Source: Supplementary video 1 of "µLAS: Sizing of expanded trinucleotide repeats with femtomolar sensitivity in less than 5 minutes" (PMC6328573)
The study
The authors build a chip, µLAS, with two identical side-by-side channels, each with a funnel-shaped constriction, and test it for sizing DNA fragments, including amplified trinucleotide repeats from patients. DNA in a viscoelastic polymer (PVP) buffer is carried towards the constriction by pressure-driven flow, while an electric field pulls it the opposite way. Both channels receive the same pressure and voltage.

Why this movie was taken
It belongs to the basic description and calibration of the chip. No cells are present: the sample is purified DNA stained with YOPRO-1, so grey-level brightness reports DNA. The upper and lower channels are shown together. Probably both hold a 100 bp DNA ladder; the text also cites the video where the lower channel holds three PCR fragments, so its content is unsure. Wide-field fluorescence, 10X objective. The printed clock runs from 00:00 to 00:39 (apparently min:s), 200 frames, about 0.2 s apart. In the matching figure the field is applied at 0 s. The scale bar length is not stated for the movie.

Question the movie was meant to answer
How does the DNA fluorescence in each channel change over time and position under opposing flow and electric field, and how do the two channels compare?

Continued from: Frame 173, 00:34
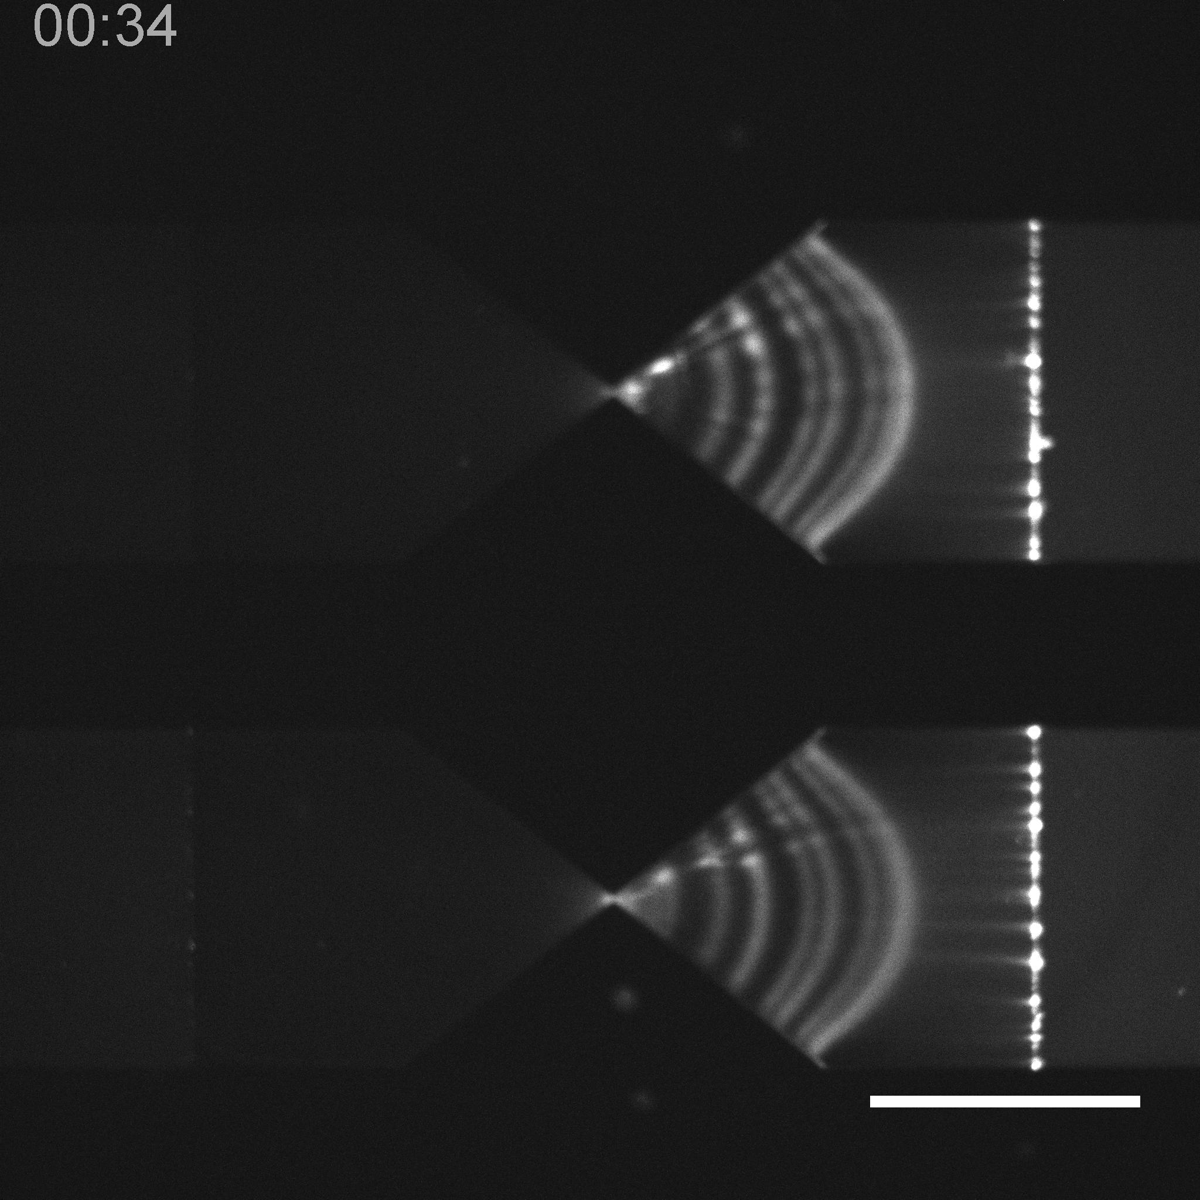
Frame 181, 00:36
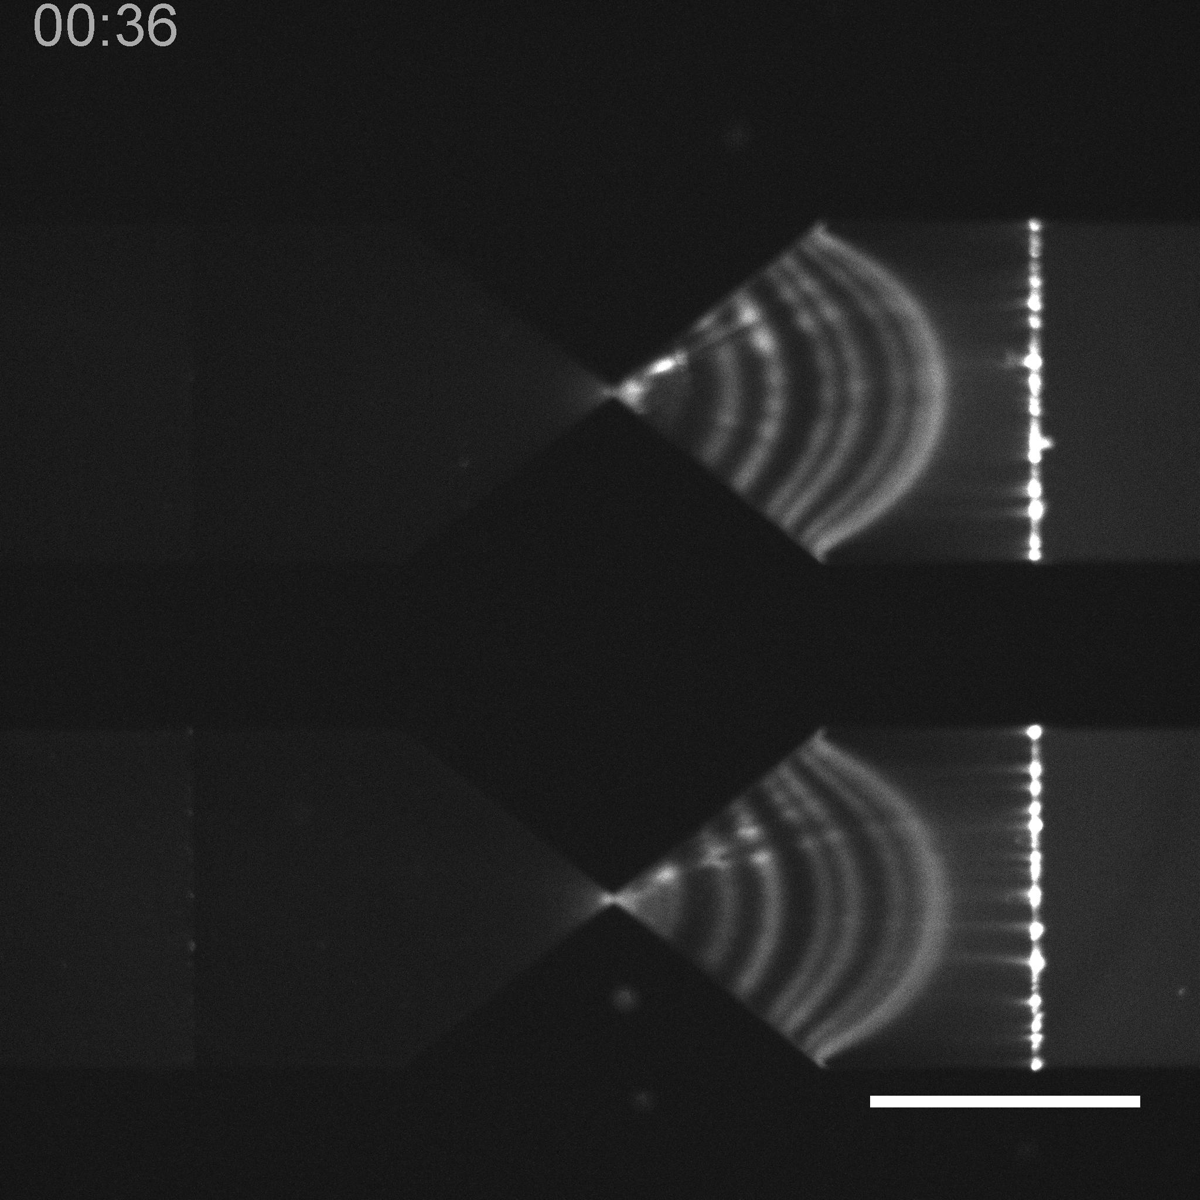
The longest DNA fragments keep outpacing the rest, so the ladder keeps stretching from its front. Along the midline the front gains about a tenth in distance from the throat, level in both channels and at a rising speed, while the enriched rung gains only about a fourteenth and the arc inside it about a twentieth. This fits a shared shift in the flow-field balance acting on gentler gradients beyond the mouth, though slow migration toward fixed points remains possible.

The ends of the front have reached the funnel corners and now stay close to them as its middle moves on. Flow and field are probably weakest there, so DNA at the wall lags and the front bows further.

The closely spaced pair draws apart, and a fainter arc is clearer just behind the front, suggesting that neighbouring lengths are still resolving. The front dims modestly but remains a band, so some focusing survives in the straight channel.

The wall-side spots near the throats drift outward by a few per cent, much like the inner arc, which suits a population of short fragments better than stuck DNA. Beads along the particle-lined edge have merged almost into a line as it goes on collecting DNA.

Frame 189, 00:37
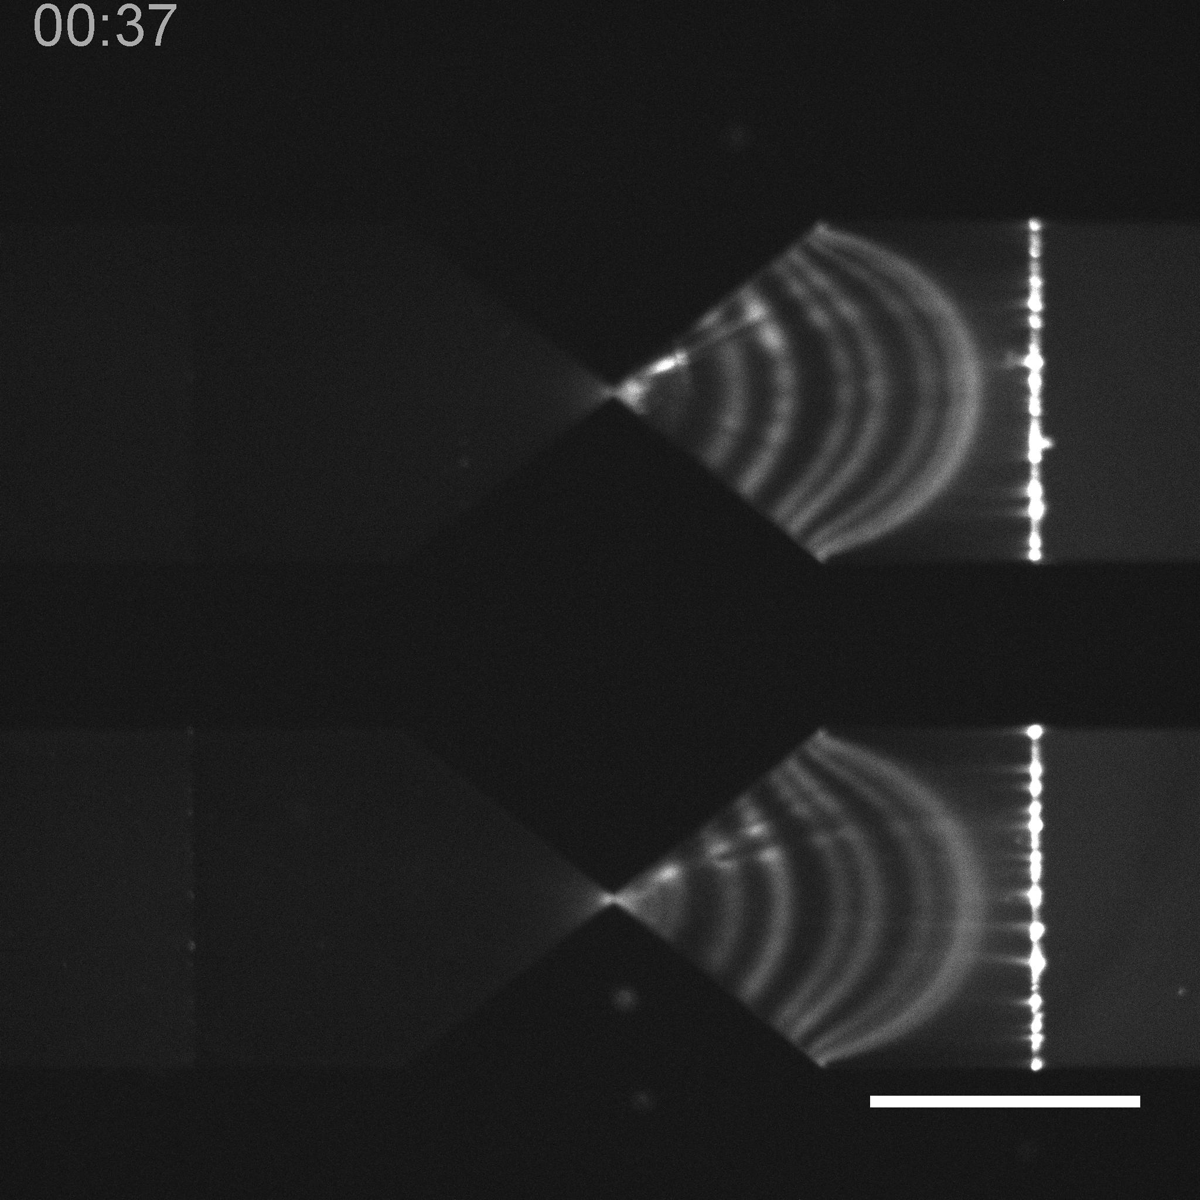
The DNA ladder keeps moving upstream, its front now faster and its inner rungs slower, so the balance between flow and field has not settled for the longest fragments. Along the midline the front and the faint arc behind it gain about a tenth in distance from the throat, the closely spaced pair about a twelfth, the enriched rung about a sixteenth and the innermost arc under a twentieth, as expected if steep gradients near the throat hold short fragments more tightly.

In the upper channel, the arc behind the front now stands apart as its own population, making about six rungs. The lower channel shows matching rungs at nearly the same distances, within about 2–3%, which favours the same ladder in both channels as well as equal forces. Its front is dimmer and more diffuse, perhaps because it carries less DNA.

The front's ends remain at the funnel corners while its middle nears the particle-lined edge, deepening the bow. The front is still a band, so focusing persists. The wall-side spots near the throats move only slightly, as the inner rungs also slow. The edge still gains DNA while the funnels lose some, so the edge continues to compete for the supply.

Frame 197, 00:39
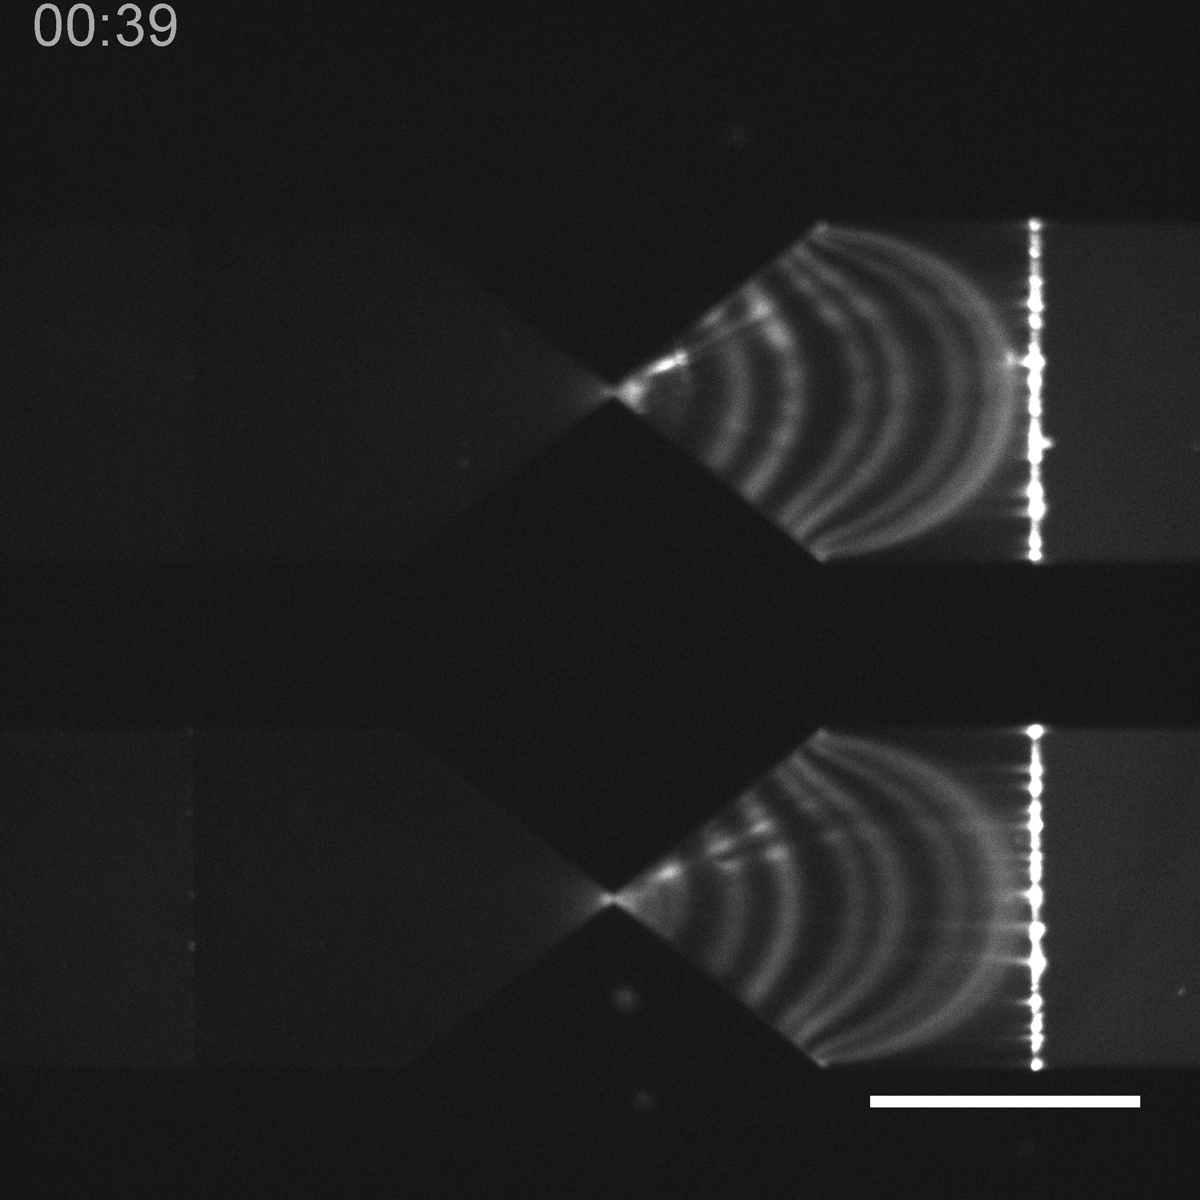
The longest DNA fragments in the ladder have almost reached the particle-lined edge, and the ladder is still stretching, so the front has no fixed balance yet. Along the midline the front and the arc behind it again gain about a tenth in distance from the throat, the closely spaced pair gains somewhat less and the inner rungs only about a twenty-fifth. Gaps widen all along the outer ladder, between the enriched rung and the pair, between the pair and the arc behind the front, and between that arc and the front. The inner rungs are slowing even as the front speeds up, which suggests that short fragments may be nearing their balance points. A shared shift in the flow-field balance acting on steep gradients near the throat and shallow ones in the straight channel would also do this.

The lower front is fading and diffuse where streaks from the edge run into it, so incoming DNA may blur it, or focusing may be weakening. The upper front dims but remains a band. Ends at the corners hold still; the wall-side spots near the throats creep outward, the upper one stretching along the wall.

Rungs stay level in the twins, supporting equal forces and the same ladder; differences in brightness and local unevenness remain.

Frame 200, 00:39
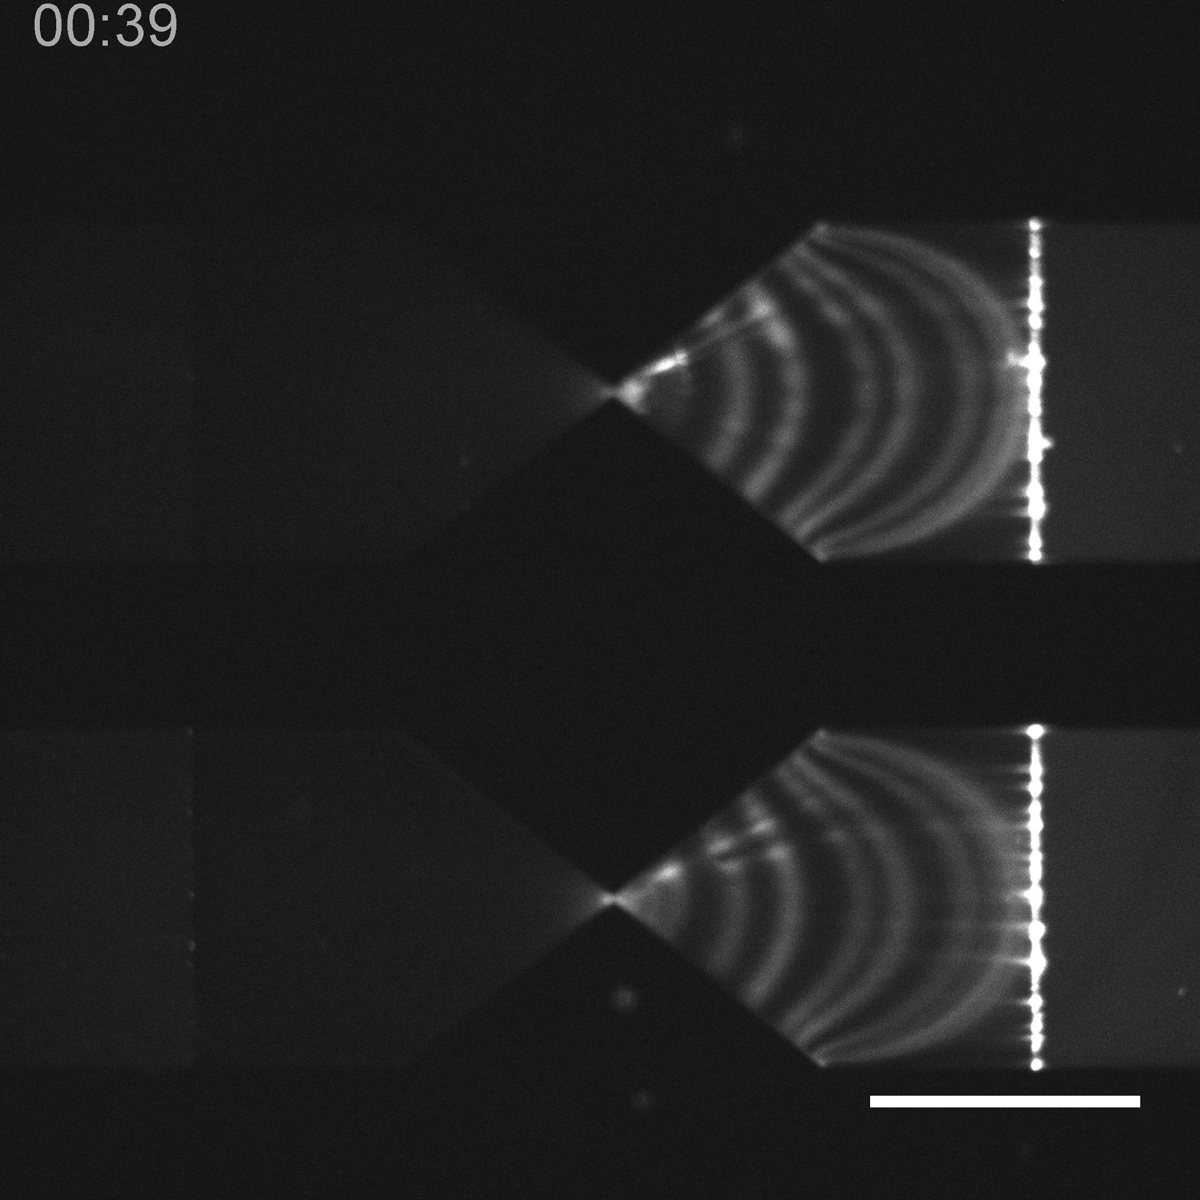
The longest DNA fragments finish the movie at the particle-lined edge: over these last 0.6 s or so, the middle of the upper front closes most of its remaining gap and begins to merge with the edge's glow. The lower front reaches about the same distance but is harder to trace among the streaks. The closely spaced pair also moves slightly upstream, while the enriched rung and the arc inside it barely shift, so the ladder is still stretching from its front, as gentler gradients there would allow.

No band appears beyond the edge, so the frames cannot show whether the longest fragments would stop there or cross. If the edge is a step into a deeper reservoir, flow and field should both drop and focusing would probably weaken, but this is a guess. The twins still match in rung position, and neither has reached a steady state.

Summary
YOPRO-1-stained DNA is carried by flow toward each throat and pulled back by the electric field. In earlier work with PVP solutions, these opposing forces also push DNA toward the walls, more strongly for longer molecules, so fragments concentrate at size-dependent positions. From about 3.5 s, DNA piles up just upstream of both throats together, and a depletion front sweeps away through each downstream reservoir, showing both the flow direction and retention. By 00:10 a cap spans each funnel. From about 00:13 the lower cap splits into nested arcs; the more crowded upper one follows. By 00:28 at least five populations are resolved in the lower channel, and by 00:37 about six in both. The pattern keeps moving upstream, nearly in proportion until about 00:30, then stretching from its front, which speeds up and nears the particle-lined edge at 00:39 while the inner rungs slow. Flow and field probably change more gently far from the throat. No full steady state is reached, perhaps because the applied balance was changed during the run. From about 00:23 the edge itself collects DNA, and by about 00:31 the funnels stop gaining.

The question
The movie answers the question partly. It clearly shows that DNA fluorescence concentrates upstream of each throat (00:05–00:10), splits into arcs (00:13–00:20), then spreads upstream (00:28–00:39). The twins match closely in position: front and rungs lie within a few per cent of the same distances from the throat at 00:20, 00:28 and 00:36, supporting equal forces and probably the same ladder. Brightness does not match: both channels start filling together, but the upper gains about a fifth more signal and is patchier and more saturated, although its supply reservoir is no brighter; the lower front ends fainter and more diffuse. Fragment sizes, DNA identity, amounts and applied settings cannot be read from the frames, nor can final balance positions.

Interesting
DNA gathers at the particle-lined edge, which is sparsely spotted at 00:20 but nearly continuous by 00:36, with streaks toward the throat. Its gain coincides with the funnels ceasing to fill, so it probably intercepts the supply. A depth step there may form a second trap, perhaps for very long or aggregated DNA. The brightening is certain, its cause is not. Dye-only and single-length DNA controls, with field on and off, would test this.

The front's ends stay at the funnel corners from 00:36 while its middle advances. Weak local flow and field probably hold them; I am fairly confident of the behaviour, less of the cause. Rounded corners and simulations would test it, and show whether midline readings size DNA better.

The main upper clump and the lower radial slit both arise where faint material was stuck from the first frame: bands flare as they cross it and leave a wake, so snagging is likely. The evenly spaced spokes and beads elsewhere in the upper channel are not explained by it; instability of concentrated DNA is plausible, with low confidence. Diluting DNA, varying the field and swapping chips would separate these.

